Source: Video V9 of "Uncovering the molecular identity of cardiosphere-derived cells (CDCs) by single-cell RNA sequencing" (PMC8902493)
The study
The authors compare CDCs, cells grown from human heart biopsies through 3D spheres and growth factors, with other heart cell types, and test what the extracellular vesicles (EVs) released by CDCs or by cardiac fibroblasts (CFs) do to cultured cells.

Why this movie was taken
By file order it belongs to the CF scratch assays (V8-13). A cell layer is scratched and the gap is filmed. The EC version of the assay used mitomycin C to prevent proliferation; the CF version was done analogously. Conditions were growth medium, serum-free medium, or serum-free medium with infant or adult CDC- or CF-EVs. Which one this file shows is not stated; second in the usual order would be serum-free medium alone. Whether the CFs are human or mouse is also unclear. The image is unlabelled grey transmitted light, one panel, with no fluorescent marker. The printed clock runs from day 0, 0:00 to day 2, 0:00 (48 h). A scale bar in µm is printed at lower left.

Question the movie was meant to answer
Do the cells at the scratch edges move into the cell-free area, and if so how and how far over two days?

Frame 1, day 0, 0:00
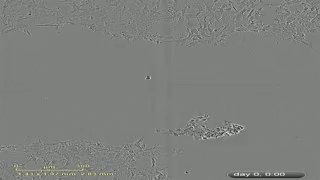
These are cardiac fibroblasts, the connective-tissue cells that build and remodel the heart's matrix. In culture they form a layer of spindle-shaped cells, each gripping the substrate through integrin adhesions and pulling on it with actomyosin. In other fibroblast cultures, scratching removes contact on one side, so edge cells extend actin-driven lamellipodia into the space and crawl in, mostly as individuals rather than as a tight epithelial sheet. If mitomycin C was used as described, division is blocked and any filling must come from migration and spreading; in dermal fibroblasts the drug also slowed closure itself (PMC7529912). The assay asks how much movement the medium, or vesicles added to it, supports.

At time zero the wound is fresh and open: two fibroblast layers of thin, interlaced cells face each other across roughly 1.1 mm of almost bare substrate, and no front has yet advanced. (The printed field size shows that the picture is squashed about 2.4-fold across the wound, which distances here allow for.) The lower layer is missing on one side, and near that denuded area lies a compact, high-contrast clump of crowded, rounded-looking cells. This is probably a strip of monolayer torn up by the scratch, which shrank under its own contractile tension once its anchorage was lost. It may be dead, floating, or still partly attached; if viable and able to re-adhere, it could seed cells inside the gap, independently of the edges.

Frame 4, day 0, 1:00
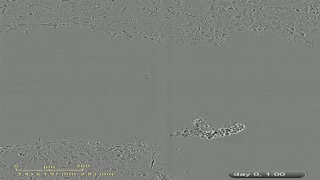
The torn strip of fibroblasts is pulling itself together, while neither wound edge has clearly advanced. Its thin tail has shortened by roughly 60 µm towards the body and its loose side arm has curled into a hook, yet the opposite end has hardly moved. Free debris would more likely drift as a whole, so that end is probably still anchored to the dish. Actomyosin contraction across surviving cell–cell and matrix links could reel in the unanchored parts, which would mean some cells are alive, although passive recoil of torn matrix or folding by fluid flow could look similar.

In mid-gap, a small compact body has become a faint, broader outline. It may be a dislodged cell re-attaching and flattening, but a focus change could also explain it.

The still edges fit a lag while fibroblasts rebuild adhesions and polarise; one hour is too short to judge what the medium supports.

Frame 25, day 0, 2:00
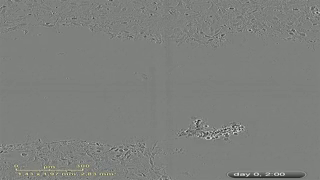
The torn fibroblast strip is still drawing in, but more slowly: its tail shortens by roughly 40 µm, against about 60 µm in the previous hour, while the opposite end stays in place. That decline fits tension running down, either as actomyosin shortens against a held end or as stretched matrix finishes recoiling, so it does not settle whether the cells are alive. The hooked side arm has condensed into a compact knob.

The strip is also changing in texture. Rounded, cell-sized bodies now bulge from its lower margin and anchored end, so its smooth outline has become lumpy. Cells there are probably rounding up and loosening from their neighbours, which could precede either crawling out or dying; none has spread onto the dish yet.

The mid-gap body is now fainter and more broken up, so the earlier idea of a re-attaching cell is weaker. Beside the denuded area, a dense streak at the lower wound edge has softened, perhaps as crumpled cells flatten back down. Neither front has clearly advanced.

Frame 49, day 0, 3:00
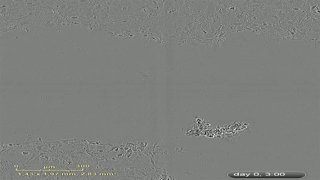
The torn fibroblast strip is now reshaping at both ends instead of only being reeled in. Its tail draws in by a further 35–40 µm or so and thickens at its base, while the opposite end reaches outward by about 20 µm and changes from blunt and lumpy to tapered. This corrects my earlier view of that end as a fixed anchor. The side knob hardly moves, so the whole strip has not simply drifted. Cells at the tapered end may be gripping the dish and pulling outward, although partial detachment and sliding could look similar.

The rounded bodies along the lower margin have lost contrast, leaving a faint fringe. Those cells are probably flattening onto the substrate, but the monolayers also look softer, so focus may contribute. The mid-gap body now shows thin, elongated outlines, which makes a re-attaching cell plausible again.

At the upper wound edge, one faint process now points roughly 50–70 µm into the gap, the first sign of a cell polarising there. Neither front has advanced as a whole, so the lag continues at three hours.

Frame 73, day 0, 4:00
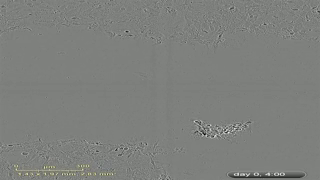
The fibroblasts in the torn strip now appear to be shifting from contraction alone to re-adhesion. Its tail still draws in by about 30–40 µm, much as in the previous hour, so the pull has not simply run down as I suggested at two hours. Meanwhile the far end edges outward by perhaps 10 µm, and the side knob unfolds into a pointed arm, leaving the strip bowed. Fine projections now fringe its lower margin and both ends. This supports living cells putting out actin-driven protrusions, gripping the dish and pulling on one another, though matrix strands drawn out as the strip shrinks could look similar.

At the upper wound edge, the early process sharpens but gains only about 10 µm, and a few other thin ones appear, probably early protrusions of polarising fibroblasts. Their cell bodies have not clearly followed, and the lower front is essentially unchanged, so real gap closure has yet to begin. The mid-gap body keeps its elongated outline without travelling, which still fits a spread cell.

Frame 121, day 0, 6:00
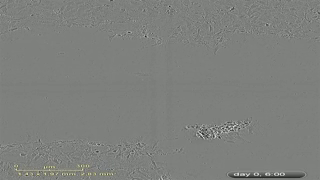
The torn fibroblast strip is now folding at one end and spreading at the other. At the tail end, the remnant of the tail keeps drawing back and rounds into the compact body, while the pointed arm beside it reaches outward by about 20 µm per hour and swings away from its bowed position. The far end, facing the denuded area, holds its place, and thin, spindle-like outlines now fan from the lower margin beneath it. Cells there are probably crawling onto the dish, their new adhesions resisting the pull of the mass. This strengthens the case for living cells, though none has fully left.

At the upper wound edge, the early process has become a distinct V-shaped projection but gains little ground, and a second, long thin process appears farther along. The fronts otherwise hold, so six hours have brought outgrowth from the strip but little closure. The mid-gap body lies thinner and reoriented, again like a spread cell.

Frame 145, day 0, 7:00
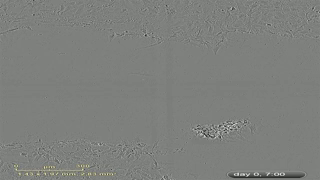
The torn fibroblast strip has gone back to contracting at its tail end, so the outward swing of its arm did not last. That pointed arm retracts by roughly 35 µm and merges with the neighbouring rounded end, while the far end gives up perhaps 10 µm, leaving a compact wedge. The arm's hold on the dish was probably weak, so actomyosin tension in the mass could reel it in once that hold slipped; passive folding of a loose flap could look similar. Spindle-like outlines beneath the far end stay outside the shrinking mass, and a pointed outline now shows just beyond it, which suggests those cells have a firmer grip.

At the upper wound edge, the V-shaped projection fills out into a clearer triangle without its tip advancing, and long, thin processes sharpen elsewhere along the margin. Edge fibroblasts are probably elongating and polarising, but neither front has clearly moved. The mid-gap cell still stays put.

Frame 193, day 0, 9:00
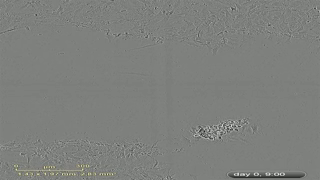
The torn fibroblast strip now appears to be giving up cells from both ends, while its crowded core neither shrinks nor travels much. The end reeled in at seven hours frays within the first hour into rounded bodies and fine projections. By nine hours a thin, slanted process lies just outside it, facing the isolated cells near the lower edge. Beyond the tip of the far end, pointed spindle-like cells have edged perhaps 10–20 µm outward and now look separate from the mass.

At the margins, adhesions gripping bare dish probably now outcompete cell–cell links, letting actin-driven protrusions pull cells free, while the core stays under tension. Outgrowth at both ends makes passive matrix recoil a weaker explanation, though thin links to the strip could go unseen.

Neither wound front has clearly advanced: the V-shaped projection holds its tip, and an elongated cell beside the upper edge looks longer without crossing. The mid-gap cell makes no clear net movement. At nine hours, the strip remains more active than the edges.

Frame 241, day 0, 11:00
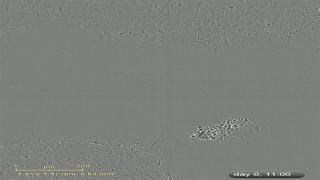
The fibroblasts leaving the torn strip now show most clearly at its far end. The pointed cells beyond that end advance roughly 20 µm, and the spindle-like cells beneath it form a longer fan, while the crowded core holds its shape. This fits cells gripping bare dish with new adhesions and protruding away from their neighbours. At the blunt former tail end, fine projections give way to a smoother margin. The slanted process outside it stays faint but visible, and now lies roughly 50 µm farther toward the lower layer. That fits a thin, flat cell slowly leaving this end too.

The mid-gap cell is lengthening strongly, its thin outline about doubling to near 200 µm. This is probably a fibroblast pulling out opposed processes along one axis, though two cells end to end could look alike. The elongated cell at the upper edge also stretches slightly into the gap. The V-shaped tip and both fronts otherwise hold, so edge cells are polarising more than travelling.

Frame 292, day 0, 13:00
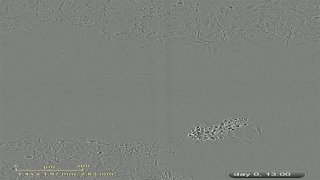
The fibroblasts with the most free dish around them are still lengthening, while the crowded strip is nearly static. The elongated cell at the upper edge now curves into the gap, its free tip reaching roughly 60 µm deeper while its rear stays near the margin. The mid-gap cell also keeps stretching, to perhaps 240–270 µm, mainly from one end. Actin-driven protrusion and new adhesions at the leading end, with the rear still held, would produce such shapes. These cells are lengthening more than relocating, and the mid-gap outline, with a faint break in it, could still be two cells end to end.

Another narrow triangular process sharpens along the upper edge, but the earlier V-shaped tip hardly advances and neither front has moved as a whole.

The strip's blunt end creeps outward by about 10–20 µm with fine projections, and the pointed cells beyond its far end gain less than 10 µm, more slowly than before. Escape at that end has therefore not accelerated, perhaps because cell–cell or matrix links still restrain those cells.

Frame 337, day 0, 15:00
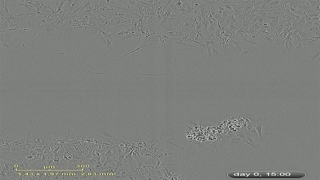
Fibroblasts are now travelling as well as stretching. The elongated cell at the upper edge has freed its rear from the margin: its trailing end moves about 90 µm while its tip gains roughly 55 µm, leaving a shorter, straighter cell alone in the gap. This fits a crawling cycle in which the front grips, rear adhesions finally release and actomyosin pulls the body forward.

The mid-gap outline has parted into two thin segments whose outer ends move opposite ways, so its earlier lengthening was probably two cells sliding apart rather than one stretching. They might be daughters of a division, but no rounding was seen; a single cell with an invisibly thin middle remains possible.

Along the upper edge, the V-shaped projection has divided into a thin process and a short spindle beside it, and a flattened cell appears just beyond the margin. The lower edge puts out its first thin processes, up to about 100 µm long. The lag is therefore ending cell by cell, without either front advancing as a sheet. The torn strip's core softens slightly while cells beyond its far end barely move. The slanted outline outside its blunt end is now longer and clearer, probably one or two flat cells spread between strip and lower layer.

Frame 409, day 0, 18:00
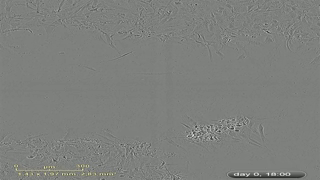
The fibroblasts are now entering the gap from several sources, still as individuals. The free cell near the upper edge continues its crawling cycle: its rear comes up about 85 µm while its tip gains 20 µm at most, leaving a shorter, thicker body. That fits rear adhesions letting go and actomyosin drawing the cell together.

One mid-gap segment has shortened, turned and shifted toward the upper edge, mostly between 16:00 and 17:00, while its faint partner stays behind. Independent movement makes two separate cells much more likely than one with an invisible middle.

One half of the divided V-shaped projection extends by about 60 µm as a slender spike, and the narrow triangular process lengthens toward the free cell. Thin processes along the lower edge also multiply and lean out by up to about 120 µm, so cells there are polarising too.

The torn strip sprouts straight, spindle-like projections from its blunt end, and its core looks looser, probably as cells trade neighbour contacts for grip on the dish. A cell beyond the far end has become a clear spindle, edging outward by about 10 µm. Most of the gap remains empty.

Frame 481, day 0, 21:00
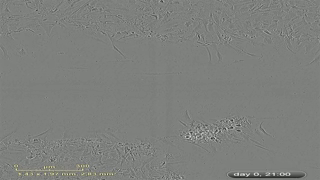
The cardiac fibroblasts are still entering the gap one by one. At the upper edge, the narrow triangular process near the free cell has filled out, mainly after 19:00, into a thick spindle still joined to the margin at its rear. That fits a cell body being drawn into its leading process. The free cell just ahead thins and turns hour by hour until only a thin outline lies along the wound, so it has probably flattened; merging with the spindle is less likely. A long slanted process also leaves this edge farther along, and a few thin ones rise from the lower edge.

Mid-gap, the shorter cell turns parallel to the wound and fades, while its partner's tip advances roughly 10 µm per hour. Without a gradient or neighbours to orient them, such cells may wander rather than cross.

The torn strip's core broadens and its blunt end moves outward by about 20 µm, while one projection steepens and reaches roughly 70 µm farther into the gap. Beyond the far end, the clear spindle bends away from the mass. More cells are probably gaining a grip, yet most of the gap remains empty.

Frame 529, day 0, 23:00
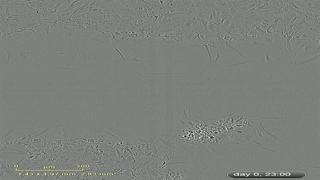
The cardiac fibroblasts are now releasing whole cells from the upper edge. The thick spindle that grew from the triangular process has thinned or lost its link to the margin while its front advances perhaps 50 µm, as expected when rear adhesions release and the body follows. A thin, fork-ended cell lies along the wound at its tip, supporting the idea that the earlier free cell had flattened and turned, not merged.

Farther along, the long slanted process develops a dense body near its tip by 22:00. By 23:00 a compact cell sits alone, roughly 100 µm ahead of the shorter process that stays behind, so two overlapping cells have probably separated.

Mid-gap, one cell lengthens parallel to the wound and its partner's tip stalls, which again fits unguided wandering.

The torn strip's blunt end holds, but more of its rounded bodies become short spindles and fine projections multiply along its upper margin. The spindle beyond its far end thins into two diverging outlines, either a branched cell or two cells. Faint, flat outlines between strip and lower edge suggest cells there are spreading.

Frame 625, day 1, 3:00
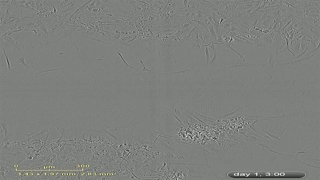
The cardiac fibroblasts are now crossing the outer part of the gap by cycles of stretching and contracting. At the upper edge, the thick spindle crawls inward as a whole: its rear and front move together by about 40–50 µm, so it has come free. The fork-ended cell thickens by 1:00 into a dark spindle pointing into the gap, then shortens by 3:00 into a compact body with two leading processes. Its rear probably released before competing protrusions divided the front. Farther along this edge, a faint, flat cell also becomes a dense spindle.

Mid-gap, the two separated cells move apart along the wound by tens of µm, mostly after 1:00, and the shorter one begins to tilt toward the lower side.

The torn strip's upper-margin projections lengthen into a near-parallel fan, while its blunt end advances about 20 µm. A kinked, thin cell now lies between it and the lower edge, perhaps beginning a bridge. Most of the strip's cells remain crowded, and the central gap is still largely empty.

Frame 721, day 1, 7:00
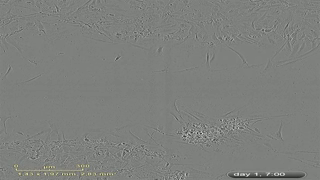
Some cardiac fibroblasts in the gap are losing ground while others advance, so crawling is not yet well coordinated toward closure. The thick free spindle at the upper edge creeps inward until about 5:00, then collapses by 6:00 into a compact body, giving up most of its forward reach. A second free spindle shortens similarly and then re-extends along a different axis. Their leading adhesions probably slipped under actomyosin tension, letting each cell repolarise. The fork-ended cell flattens again, apparently as a thin outline along the wound. By contrast, the shorter mid-gap cell turns into a diagonal spindle and crawls nearly 30 µm per hour, as much toward the middle of the gap as along it. One spindle of the original V-shaped pair also pulls its rear about 70 µm clear of the margin.

From the lower edge, one long process now reaches well over 200 µm into the gap. A curved projection from the torn strip's upper margin reaches about 100 µm farther, mostly by 5:00. Beyond the far end, an escaped spindle becomes three-pronged and turns toward the gap. Thin outlines now cross between strip and lower edge, strengthening the bridge idea, although actual cell contacts cannot be resolved. The central gap remains largely open.

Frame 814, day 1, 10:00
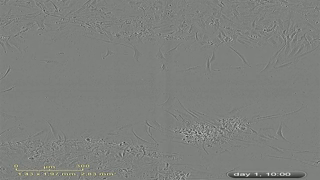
One cardiac fibroblast is now crossing the middle of the gap, while others are still repolarising. The diagonal mid-gap spindle crawls roughly 160 µm in three hours, about as far across the wound as along it, and passes the midline toward the lower side. It keeps one spindle shape and one heading throughout, as a stably polarised cell does.

The collapsed compact spindle near the upper edge re-spreads within an hour as a thin, flat outline closer to its own margin, then becomes a three-pronged cell by 9:00. This supports slipped adhesions rather than death. Part of the flattened outline lying along the wound contracts, mostly by 8:00, into a small forked, later compact, body. Competing protrusions probably pull each cell until one grip fails. A process from the lower edge now reaches more than 200 µm beyond its margin.

The torn strip is probably releasing its first cell into the gap: the curved projection fades, shifts about 45 µm along the wound and now appears separate. A neighbouring spindle lengthens, a process at the far end reaches some 50 µm farther, and the core loosens. The bridge idea is weaker, because the kinked cell has shortened into a Y shape, leaving visible space between it and the strip. Few cells yet occupy the centre of the gap.

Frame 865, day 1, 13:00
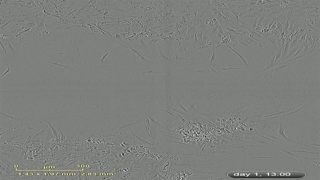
The torn fibroblast strip now shows its clearest release of a cell into the gap. The long spindle at its upper margin keeps its tip nearly in place while its rear pulls away by roughly 80–90 µm, mostly after 11:00, leaving a shorter body with bare dish behind it. That fits rear adhesions or links to neighbours failing before actomyosin shortens the cell. My earlier candidate, the curved cell, shrinks and vanishes by 12:00; it may have flattened or detached, so its release is now less secure evidence of outgrowth. The core looks more spindle-like, and fine, near-parallel processes fan from the blunt end, suggesting further cells gaining grip.

Near the upper edge, the compact forked cell stretches into a spindle by 11:00, then flattens along the wound. The three-pronged cell narrows to a short spindle. Nearby, a long process from the margin reaches deeper, probably two overlapping cells in line. On the lower side, a slim cell now appears separate, some 250 µm or more from its margin. The spindle that crossed the midline has shrunk to small bodies near the border of the field and may be leaving view. The centre of the gap still holds few cells.

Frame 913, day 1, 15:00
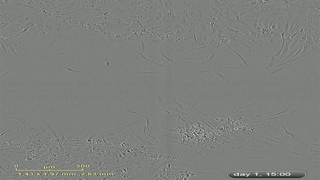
The cardiac fibroblasts are still crawling by stretching and contracting, and several now gain depth. Near the upper edge, the short spindle contracts by 14:00 into a compact, dense body lying about 70 µm deeper. Its rear comes up farther than its front, so rear adhesions probably released, although rounding before detachment or death is possible. Of the spindles descending from the old V-shaped projection, the deeper one separates from its neighbour and points into the gap, forming a forked outline with a small body beside it. Another flat cell thickens and travels roughly 70 µm, diagonally inward.

Beside the torn strip, the upper arm of the Y-shaped outline stretches about 100 µm farther, along the wound and into the gap. Another spindle off the upper margin grows a faint, bent extension into the gap, while the cell that pulled free by 13:00 stays in place, so release did not lead to immediate travel. Longer, finer processes fan from the blunt end and the core loses contrast, probably as crowded cells spread. Beyond the far end, the three-pronged cell straightens into a spindle, perhaps resolving competing protrusions into one axis. Few cells yet occupy the centre of the gap.

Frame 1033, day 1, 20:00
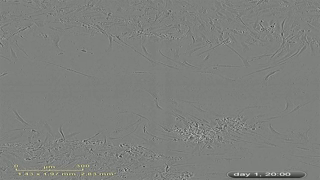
The cardiac fibroblasts are now travelling farther, some inward and some back. Near the upper edge, the compact body rounds further, shifts fastest between 16:00 and 17:00, then puts out fine processes by 18:00, ending roughly 130 µm back toward its own margin and 100 µm along it. That makes my worry about death less likely: it probably slipped its old adhesions, then re-gripped and repolarised. The forked outline parts: its inward arm becomes a separate spindle that probes deeper until about 18:00 and then draws back, while the rest rounds up. A long process from this edge reaches roughly 100 µm farther, and another cell elsewhere contracts into a dense, curved spindle.

Beside the torn strip, the bent spindle off the upper margin finally crawls: its rear moves about 40 µm and its tip about 100 µm, mostly into the gap. Two spindles at the far end's upper margin also pull away and turn to point across the wound. The Y-shaped outline breaks into separate cells, so it was probably several overlapping. Beyond the far end, the older spindle moves some 50 µm outward while a new one appears nearer the mass. The core becomes two-lobed, with fine spokes from its lower margin, perhaps as cells leaving or spreading pull it apart. On the lower side, the separate slim cell thickens into a free spindle pointing into the gap, about 200 µm or more from its margin. The centre stays sparse.

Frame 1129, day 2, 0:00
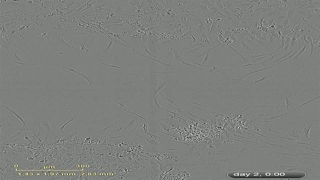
The cardiac fibroblasts end two days still crawling singly, now from all sides toward the middle of the gap. The dark, curved spindle at the lower edge releases its rear, which moves up roughly 100 µm while its front gains about 70 µm, the clearest release seen at that edge. The bent spindle above the torn strip loses its old forward extension by 22:00, then grows an arm in a new direction, deeper into the gap. Its body barely follows, so a new protrusion has probably won before the rear adhesions let go. From the upper edge, one long cell bends about 60 µm farther inward, but another slides about 100 µm along the wound and back toward its margin.

In the strip, the lobe at the far end thins while straight spindles spread around it, so crowded cells are probably still dispersing. The two spindles beyond that lobe stay free, and one creeps farther from the mass.

The leading tips from the upper edge and from the strip now reach similar depths, though at different places along the wound. The typical cell-free stretch has fallen from about 1 mm to roughly 0.4 mm, yet a sparse central band remains and the dense layers have not merged. That is substantial migration without confluence, and this movie alone cannot identify the condition.

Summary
Cardiac fibroblasts refill space as individual crawlers: actin-driven protrusions probably grip bare dish, then actomyosin pulls the rear free. For roughly 9–12 hours the wound edges mostly polarised, putting out processes such as the V-shaped one at 6:00 without advancing. A free cell in the gap by 15:00 marked the end of that lag. More cells left the upper edge by 23:00 and during day 1. Several slipped, shortened and took new headings, but others kept going, and one mid-gap cell crossed the midline by day 1, 10:00. The lower edge was slower: processes from 15:00, long ones by day 1, 7:00, and an apparently free cell on that side by day 1, 13:00.

A torn strip of monolayer followed its own course. It drew in over the first four hours, losing about a quarter of its area, frayed from about 8:00–9:00, and spread again from about 11:00, regaining its starting area by about 21:00. By day 1, 7:00 a fan of spindles surrounded it, and later several pulled free into the gap. The outgrowth indicates living cells. At 48 hours scattered spindles occupied most of the gap's depth except a sparse central band.

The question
The movie answers this partly. Edge cells do move in, singly and mainly after 12:00–15:00, while the dense fronts stay almost where they began (compare day 0, 0:00 with day 2, 0:00). Corrected for a picture squashed about 2.4-fold across the wound, the typical cell-free stretch holds near 1.0 mm until 9:00, then falls to about 0.7 mm at 24 h and 0.4 mm at 48 h. Leading upper-side tips end roughly 400–600 µm beyond their margin, and the deepest on the lower side 300–400 µm. Cells already mid-gap and those from the strip blur which ones came from the edges. Three sister scratch movies of the same paper, measured the same way, lose about 0.4–1.0 mm, so the 0.6 mm here is not unusual. Their conditions are not stated and each is a single field, so neither the treatment nor any vesicle effect can be judged. If mitomycin C was used, it may itself have slowed crawling, as it did in dermal fibroblasts (PMC7529912).

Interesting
First, the torn strip behaves like a small explant, contracting and then shedding spindles. Crowding and tension may delay escape until new adhesions win. I am fairly sure of the sequence, less of the cause. Blebbistatin, traction-force imaging and a viability dye would test it. The strip also contributes cells to the gap, so closure measurements should exclude it.

Second, most gap cells point across the wound rather than along it. The picture as shown suggests the opposite, but in true proportions about half of the elongated outlines at 48 hours lie within 30° of straight across and only about one in eight within 30° of the wound's line. This could reflect contact with crowded neighbours behind, or simply outgrowth from an edge. The early mid-gap pair, far from neighbours, lay along the wound for hours before one turned across. Tracking cells in corrected images and seeding isolated cells in the gap would separate these.

Third, granular clusters of small, rounded-looking bodies lie along the upper margin from the first hours and stand out at both margins during day 1. They could be dying cells or local contraction into heaps. I am moderately sure they are real, not of their nature. Caspase and membrane-integrity dyes with nuclear labelling would tell.

